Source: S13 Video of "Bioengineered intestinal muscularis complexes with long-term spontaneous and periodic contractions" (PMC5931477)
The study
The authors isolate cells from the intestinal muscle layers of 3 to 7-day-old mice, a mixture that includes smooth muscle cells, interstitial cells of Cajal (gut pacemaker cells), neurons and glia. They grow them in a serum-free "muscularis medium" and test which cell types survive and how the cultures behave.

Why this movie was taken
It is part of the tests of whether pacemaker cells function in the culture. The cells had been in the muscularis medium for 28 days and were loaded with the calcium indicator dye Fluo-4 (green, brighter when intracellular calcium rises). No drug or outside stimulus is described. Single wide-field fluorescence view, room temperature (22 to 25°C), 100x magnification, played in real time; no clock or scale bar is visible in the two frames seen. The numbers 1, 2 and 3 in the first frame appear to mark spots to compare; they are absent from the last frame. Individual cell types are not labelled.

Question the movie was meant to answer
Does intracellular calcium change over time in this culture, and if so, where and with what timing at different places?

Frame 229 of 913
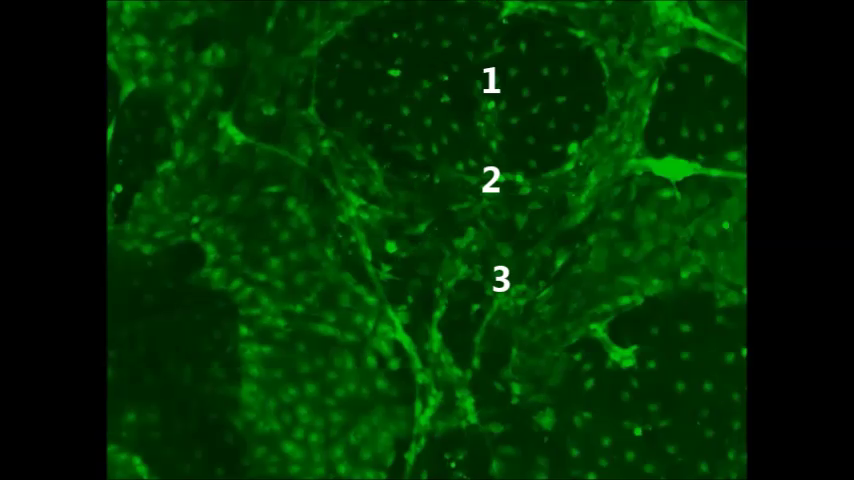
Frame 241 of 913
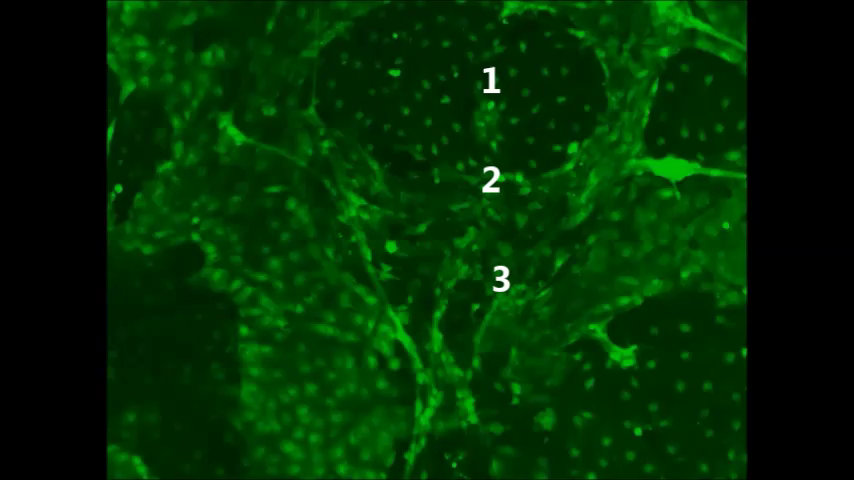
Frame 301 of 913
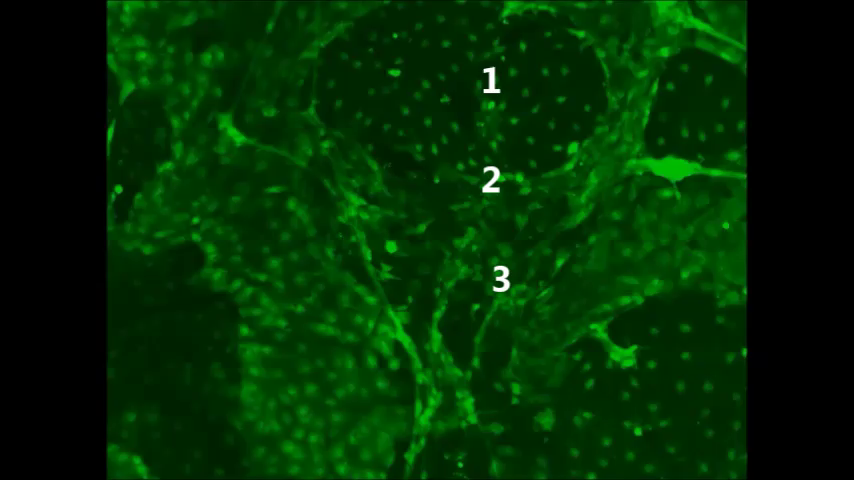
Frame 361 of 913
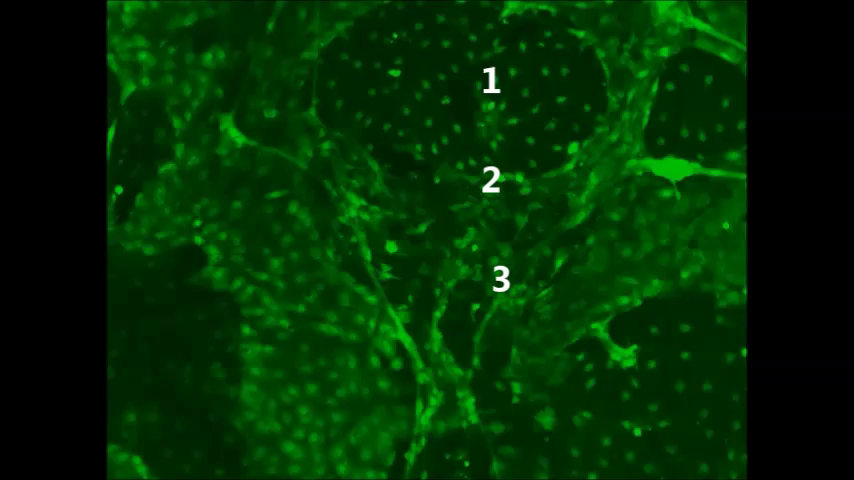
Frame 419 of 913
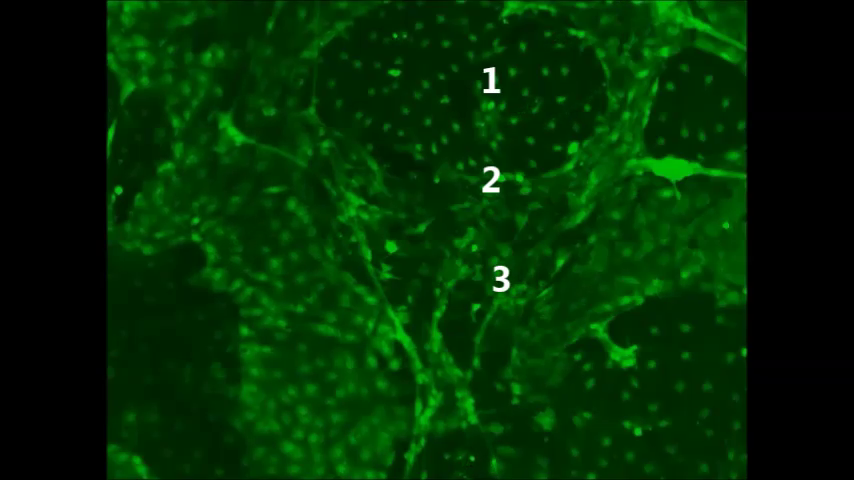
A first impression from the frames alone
More and more single cells brighten and stay bright exactly along the calcium pathway. Seen: few distinct angular cells stand out here in frame 1; some are clear by about 209, another beside digit 3 by about 417, and many by 756 to 913, while the sparse patch cells fade. Brightening is cell by cell, so bleaching or a global exposure change does not explain it. It grows over the same period in which the leader fades and delays change. Inference: a cell type with stellate shape, perhaps interstitial cells, glia or macrophages, may be accumulating resting calcium, possibly through light or dye stress; rising calcium could close gap junctions and slow conduction. Dye uptake, compartmentation or rounding into focus remain alternatives.

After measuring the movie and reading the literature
Gut cells flare one by one during filming
In a calcium-dye movie of cultured gut muscle-layer cells, 131 of 472 bright spots (cells) brighten slowly, each on its own schedule, mostly early in the recording and over much of the field rather than only along the calcium pathway; the other calcium movie shows the same in 151 of 474, and a reaction to the imaging light is the likeliest but untested cause.

In 131 of 472 detected spots in S13, taken as cells, Fluo-4 signal rises slowly by more than 25%. The decisive tests of cause (light dose, lamp-on time, a second dye, stains) cannot be run on these files, and the one indirect dose test, earlier response near the frame centre, came out against light in S13 (rho=-0.45).

The rises are real. Cells between sites 2 and 3 show smooth S-shaped increases over flat background. Above-background light about doubles while blob width is 0.92x, so refocusing is a poor explanation. Excluding the moving upper left leaves 121 of 400. Bright reference objects change by about 6% early and then little.

The framing fails. Only 19 risers lie in the pathway, 33% of its spots against 27% elsewhere (p=0.34); 48 of 62 rise in the flat patch at site 1. Patch cells rise first (median half-rise frames 163-294) and then fall; path cells rise later (559) and are still bright when the movie ends. 'Some fade while others brighten' is one rise and fall seen at different phases. Whether path cells stay bright is unknown.

The effect recurs in S12, the only other Fluo-4 movie (151 of 474), and in GFP movie S3 appears in 1 of 2,527 spots. S3 differs in magnification, sampling and perhaps light dose.

My check corrected one argument. Run backwards, the detector finds 100 and 152 risers, so a count of rises versus falls proves nothing. Timing does: in S13, 84 spots rise and 4 fall in the first 100 frames, against 8 and 55 over frames 701-801; S12 goes from 96 and 1 to 1 and 57. Something starts near the beginning of each recording. Light acting on dye-loaded cells is my leading inference (about 50%); dye chemistry without calcium (22%) and handling before filming (18%) fit much of the same data. Cell-autonomous response is supported only in the site-1 patch; the path test was underpowered, and slow spread between regions is not excluded.

The proposed chain from pathway calcium to slower conduction is not supported: the lag peaked at the beat at frame 443, with 3 of 19 path risers half-risen. Lags are coarse because of compression. The leading beat does weaken.

The paper does not report the rises: Fig 4E shows three spots for six seconds, Fig 4D one S12 trace, and its code seeks beat frequency. The nearest opened paper, PMC11567556, already describes light-driven calcium rise as part of phototoxicity. What is new is the case and the counts: a caution, not a discovery.

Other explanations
1. Dye photochemistry or redistribution without a calcium change: about 22%. For: single-wavelength dye; width falls slightly (0.92x). Against: S-shaped rise and decay, very different latency between cells.
2. Handling, temperature or medium change just before recording: about 18%. For: explains the time-locking equally well and does not need a bright-centre pattern. Against: nothing direct; timing is not reported.
3. Spontaneous slow calcium signalling unrelated to filming: about 7%. For: time-reversed counts are similar (131 versus 100; 151 versus 152), so rises are not one-way. Against: a steady process should not give 84 rises to 4 falls at the start and 8 to 55 later, nor the same order in a second movie.
4. Focus, drift, exposure or bleaching artefact: about 3%. Against: doubled aperture intensity with flat background, sub-pixel drift at the path, near-constant bright debris and cell bodies after the first frames, 121 of 400 still rise without the moving upper left. Note: bright reference objects do rise about 6% in the first 50 frames (140 to 148, 176 to 186, 177 to 187), so a small early global change exists. Sharpness changes up to 1.69x in the upper left. Bleaching probably contributes to late falls.
5. The first reader's chain (rising pathway calcium closes gap junctions and slows conduction): not supported by timing, since the lag was maximal when 3 of 19 path risers were half-risen. Junctions were not measured. Most non-path risers (101 of 112) had half-risen by then, so a shared cause for weakening and rises is open.

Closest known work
Nearest opened: PMC11567556, phototoxicity when imaging intestinal organoids; states that excitation of fluorescent molecules makes reactive oxygen species, with membrane damage due to spontaneous increase of intracellular Ca2+. Same: kind of effect. Differs: gene expression in organoids; no 'calcium' or 'GCaMP' data found in its text. It cites Knight et al. 2003, 'Live cell imaging using confocal microscopy induces intracellular calcium transients and cell death', by title closer still but not opened, and Lavi et al. 2003 (visible light raises calcium in cardiac cells; not opened).
PMC2324058 (opened): brief femtosecond laser exposure evokes calcium oscillations or waves in Fluo-3-loaded cells; targeted pulses, not imaging light.
PMC26868 (Hockberger 1999): tried, not in the collection.
PMC5290324 (abstract): light lowers calcium in arteriolar smooth muscle, opposite sign. PMC4653679 (abstract): serum-induced oscillations in mesothelial cells.
Left as new: only this preparation, the per-cell counts and the regional difference in latency in one movie. The ten searches were limited to open-access titles and abstracts.

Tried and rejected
Pathway enrichment: rejected, 19 of 57 versus 27%, p=0.34.
Rises-versus-falls count as one-way evidence: withdrawn after the time-reversal test, 131 forward/100 reversed and 151/152.
Centre-bright illumination: wrong sign in S13, weak in S12.
Spatial spread: none seen in the site-1 patch with adequate power; path and lower-right tests underpowered. Field-wide Moran 0.23 (S13) and 0.21 (S12), p<0.001, show real spatial structure at larger scale, which in S13 matches region differences; a slow field-wide spread between regions is not excluded.
Starting brightness as predictor of latency: rho 0.03.
Sigmoid fits in a check gave some unphysical half-times; half-rise crossing used instead. Spots were detected on brightest-period images, which favours cells that brighten at some time; fractions are therefore of detected spots.

